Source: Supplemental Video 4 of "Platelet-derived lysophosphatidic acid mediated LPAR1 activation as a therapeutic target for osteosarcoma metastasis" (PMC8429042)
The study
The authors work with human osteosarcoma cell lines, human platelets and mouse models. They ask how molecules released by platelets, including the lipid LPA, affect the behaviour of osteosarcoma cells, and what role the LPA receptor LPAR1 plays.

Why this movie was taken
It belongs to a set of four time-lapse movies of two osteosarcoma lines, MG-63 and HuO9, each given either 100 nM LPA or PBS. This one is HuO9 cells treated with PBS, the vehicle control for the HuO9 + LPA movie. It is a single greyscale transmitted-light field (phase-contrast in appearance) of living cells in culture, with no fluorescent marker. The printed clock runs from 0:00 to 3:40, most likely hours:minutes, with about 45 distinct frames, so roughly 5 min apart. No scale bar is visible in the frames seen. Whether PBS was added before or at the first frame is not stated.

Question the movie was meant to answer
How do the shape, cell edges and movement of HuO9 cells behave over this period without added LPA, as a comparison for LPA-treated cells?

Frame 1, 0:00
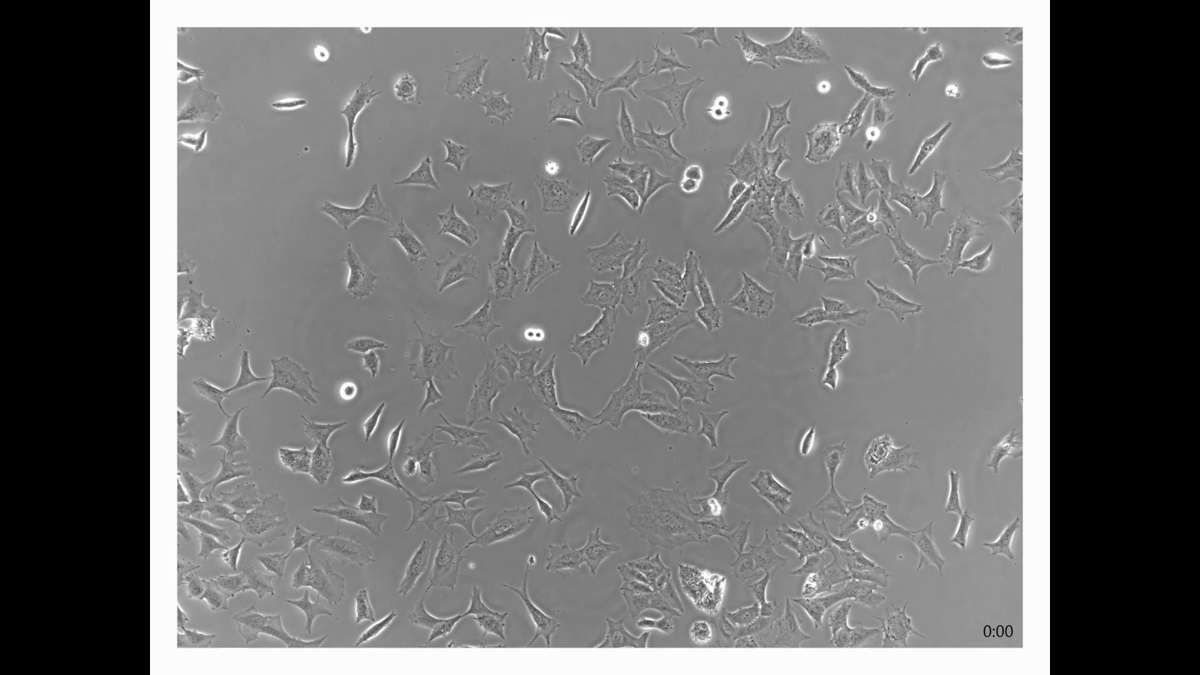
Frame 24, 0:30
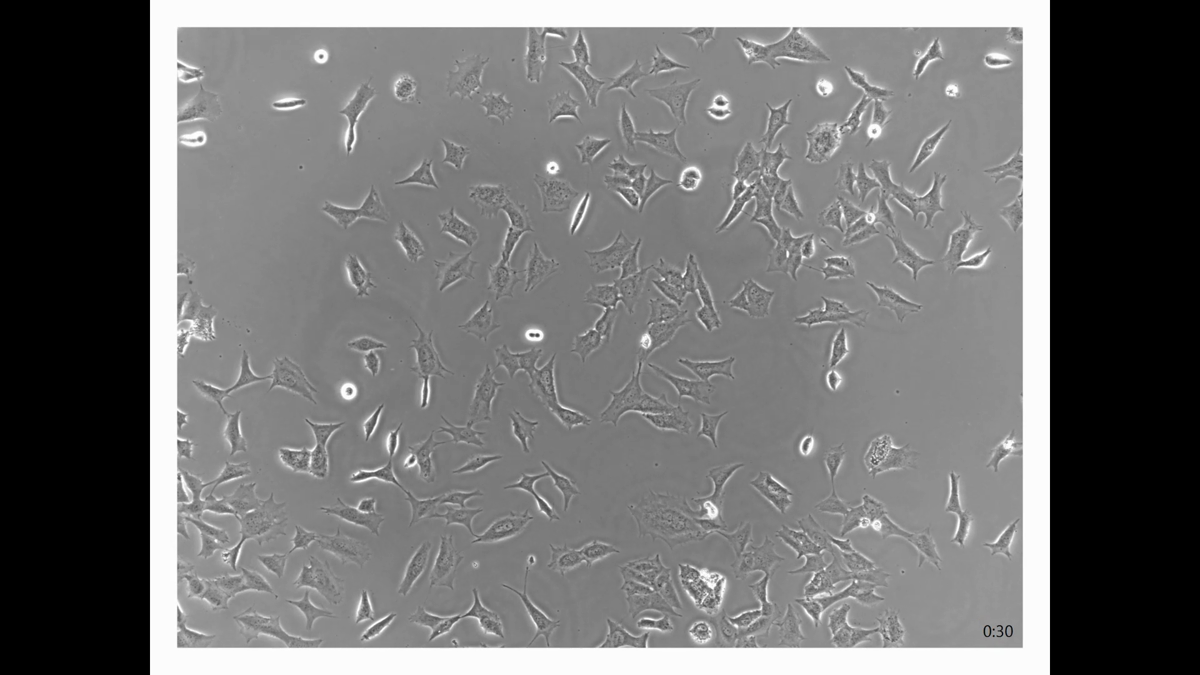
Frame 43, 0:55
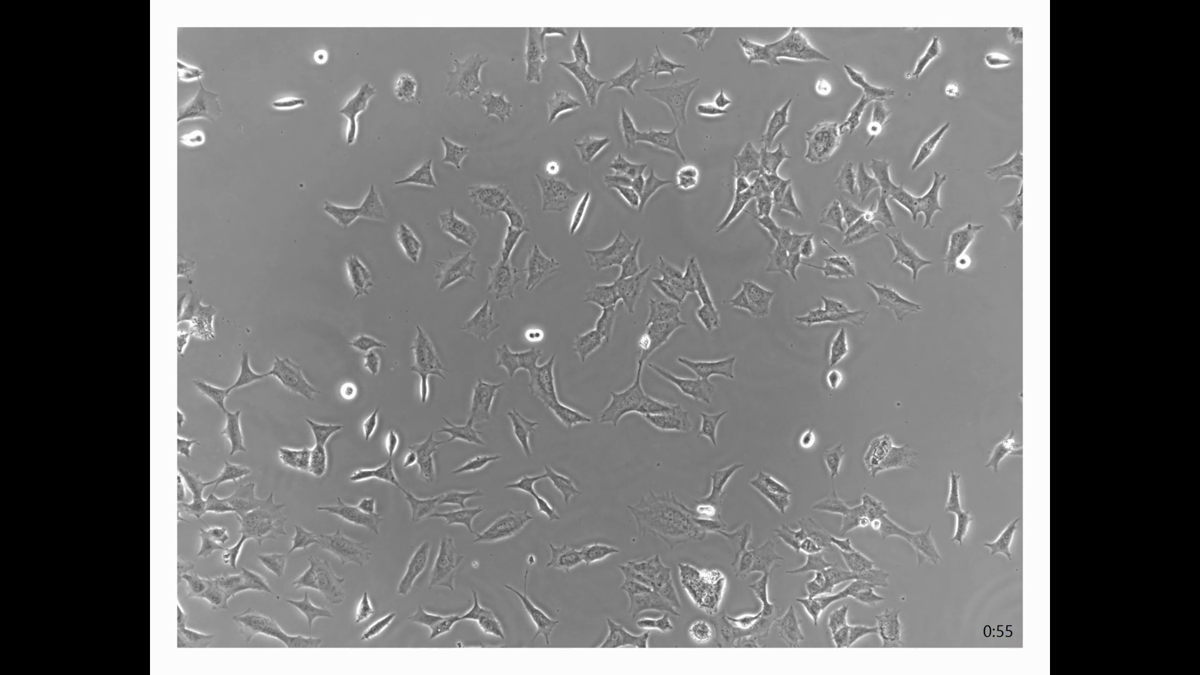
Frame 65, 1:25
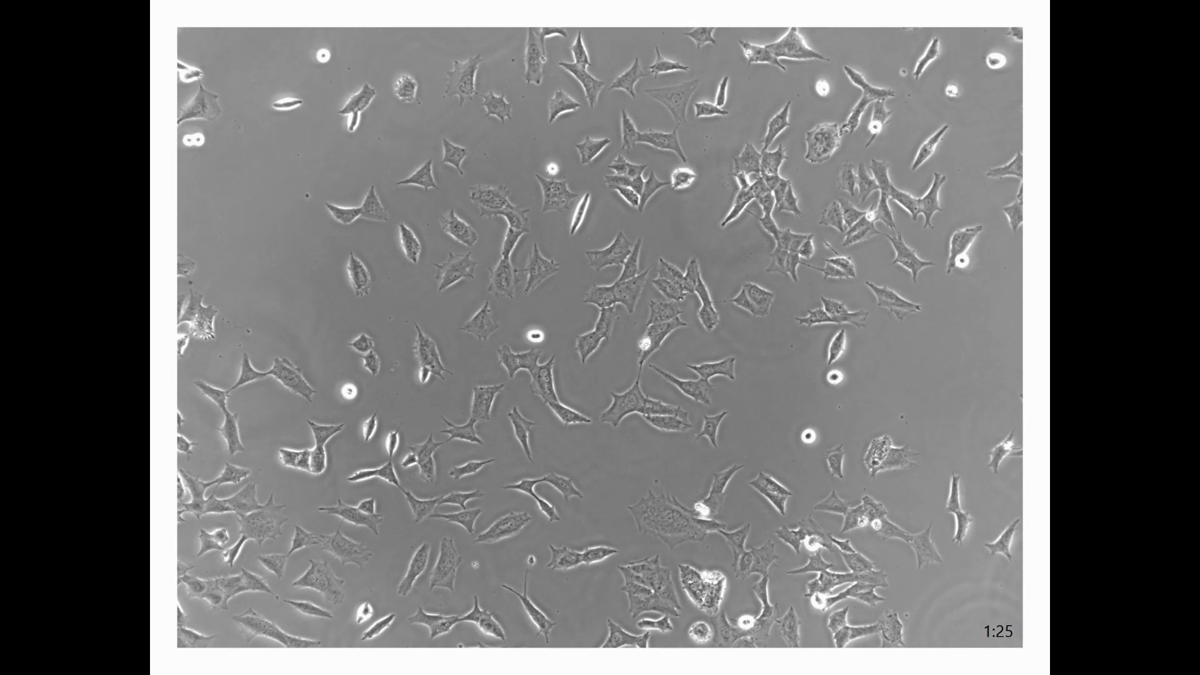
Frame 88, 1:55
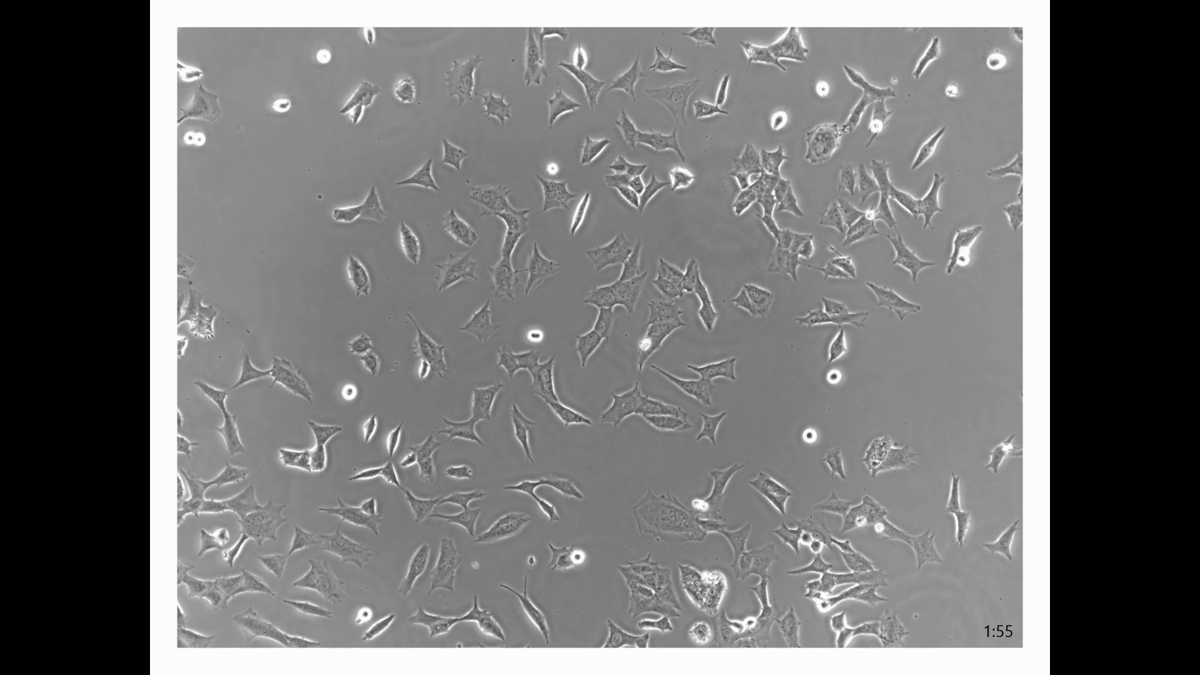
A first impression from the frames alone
Cell division seems to pause for about 95 minutes, then resume. Seen: several doublets are present at 0:00, so cells were probably dividing shortly before recording. Several bright spheres are also present. No clear new division appears until about 1:35, after which about a dozen rounded cells become doublets by 3:30. Known: cooling, medium change and stress can delay mitotic entry or slow a spindle already formed. Inference: handling or the vehicle change may have caused a transient G2 or mitotic delay that then released. If so, the rise in round cells in this control reflects recovery, and LPA comparisons on rounding or covered area would be confounded. Chance is possible with so few events.

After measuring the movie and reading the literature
Cell division starts late in the control movie
In one control recording of bone-cancer cells, no cell clearly splits during the first hour and a half and then twelve do, but cells already start rounding up to divide after about 45 minutes and one uncertain pair could shorten the gap, so this may be luck as easily as a pause.

What is missing comes first. No movie was recorded before the addition, the time of addition and stage temperature are not given, there is one field per condition, and no nuclear marker. The cause of any pause is therefore untested.

The first reader's timing is right. In the HuO9 control, 0 of 12 clear furrows fall before 95 min; the first two are at 95 min. The frames are distinct, unspliced, stable and in focus, and reading all 74 brightness transients of the early window added no clear division. With uniform timing, a gap this long has p of about 0.015, chosen after the fact. One pair at the left edge becomes a doublet at 65-70 min. I think it is two cells rounding, but if it is one division the gap shrinks to 65 min and p becomes 0.15.

The meaning is weaker. A furrow marks the end of mitosis; rounding marks its start. Four of 12 scored rounding onsets fall at 45-65 min, and the onsets fit a constant rate (p = 0.63). Early cells then take about 35-45 min to divide. So entry into mitosis did not stop for 95 min; at most there was a lull of about 45 min.

The doublets at the start are poor evidence of recent division. One of four respreads as two daughters; two lose their cleft and one never resolves. At least four bright spheres are slowly retracting cells that do not divide.

The other movies split. HuO9 + LPA has 0 of 5 furrows before 75 min, not significant alone, and 11 of 12 rounding onsets after 95 min. Pooled, 0 of 24 HuO9 onsets precede 40 min (P = 0.008, post hoc), yet the pooled test for uniform timing is not significant (p = 0.09). MG-63 + PBS has 2 of 10 furrows before 95 min, and MG-63 + LPA has metaphases at 0:00 and five furrows by about 70 min. These show the scoring can find early divisions, and speak against a handling effect on every dish.

The paper's passages, figures and supplements that I opened do not treat division in these movies. The nearest paper opened reports transient mitotic arrest in hypertonic medium, a far stronger disturbance. I favour chance (about 50%) over a handling delay (about 25%). Because both HuO9 movies lean the same way, there is no clear sign that this biases the LPA comparison. Counting every round cell as mitotic would.

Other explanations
1. Transient delay of mitotic entry from dish handling or addition (the first reader's view), about 25%. FOR: both HuO9 movies lack rounding before 40 min; each has late-division cells at 0:00 (1 in PBS, 3 in LPA), as if cells past metaphase finished while entry paused. AGAINST: 4 of 12 PBS onsets by 65 min; pooled KS p = 0.09; both MG-63 movies, described under the same protocol, divide early.
2. Loss of loosely attached mitotic cells during handling, about 10%. FOR: no flat-plate metaphase cell seen at 0:00 in either HuO9 movie. AGAINST: entry should continue at once, yet first rounding is at 40-45 min; round cells and doublets remain attached.
3. Rate rising during recording (stress, detachment, illumination), about 10%. FOR: 11 of 12 LPA onsets after 95 min; one rounded cell bursts or blebs in each HuO9 movie. AGAINST: PBS onsets cluster at 100-120 min and do not keep rising.
4. Spindle slowed in cells already in mitosis, about 3%. FOR: 1 cell, (321,52), round at 0:00, furrows only at 135 min; it may not have been mitotic at first. AGAINST: 3 early entrants divide in 35-45 min.
5. Imaging or missed events, about 2%. AGAINST: checks and full reading of early candidates. The edge pair is the one unresolved case.

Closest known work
Nearest opened: PMC2009059 (Wheatley 1973 abstract). Raised medium tonicity almost immediately stops mitotic division, affecting flow from G2 into mitosis, followed by adaptation. Same: a changed culture condition transiently blocks division. Differs: deliberate hypertonicity, with metaphase accumulation, which is not seen here.
PMC10620154 (opened as keyword passages): cites 488-nm light inhibiting mitotic entry and shows strong light prolonging mitosis. Same: recording conditions alter mitosis. Differs: fluorescence, and the effect grows with imaging time rather than easing.
Not opened, abstracts only: PMC5007458, DNA damage in late G2; PMC3720612, 25 C for 5 days then rewarming; PMC10165398, interphase cells can round in a mitosis-like way on adhesion loss, which fits the non-dividing spheres.
One search for HuO9 division timing returned no match. Left as new: only an uncertain early lull in two HuO9 fields.

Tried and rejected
Hidden early divisions: all 74 (PBS) and 48 (LPA) early candidates in HuO9 read, none added beyond the edge pair. Focus, drift, repeated or spliced frames: rejected. A 95-min stop in mitotic entry: rejected, rounding begins at 45-65 min in 4 of 12. Bright spheres as mitotic cells: rejected for at least 4 that slowly retract and do not divide. Doublets at 0:00 as proof of recent division: holds for 1 of 4. A PBS-specific effect: not supported, as HuO9 + LPA leans the same way. A handling effect on every dish: against, as both MG-63 movies divide early. Robustness of the gap statistic: fails if the edge pair is one division, p = 0.15.

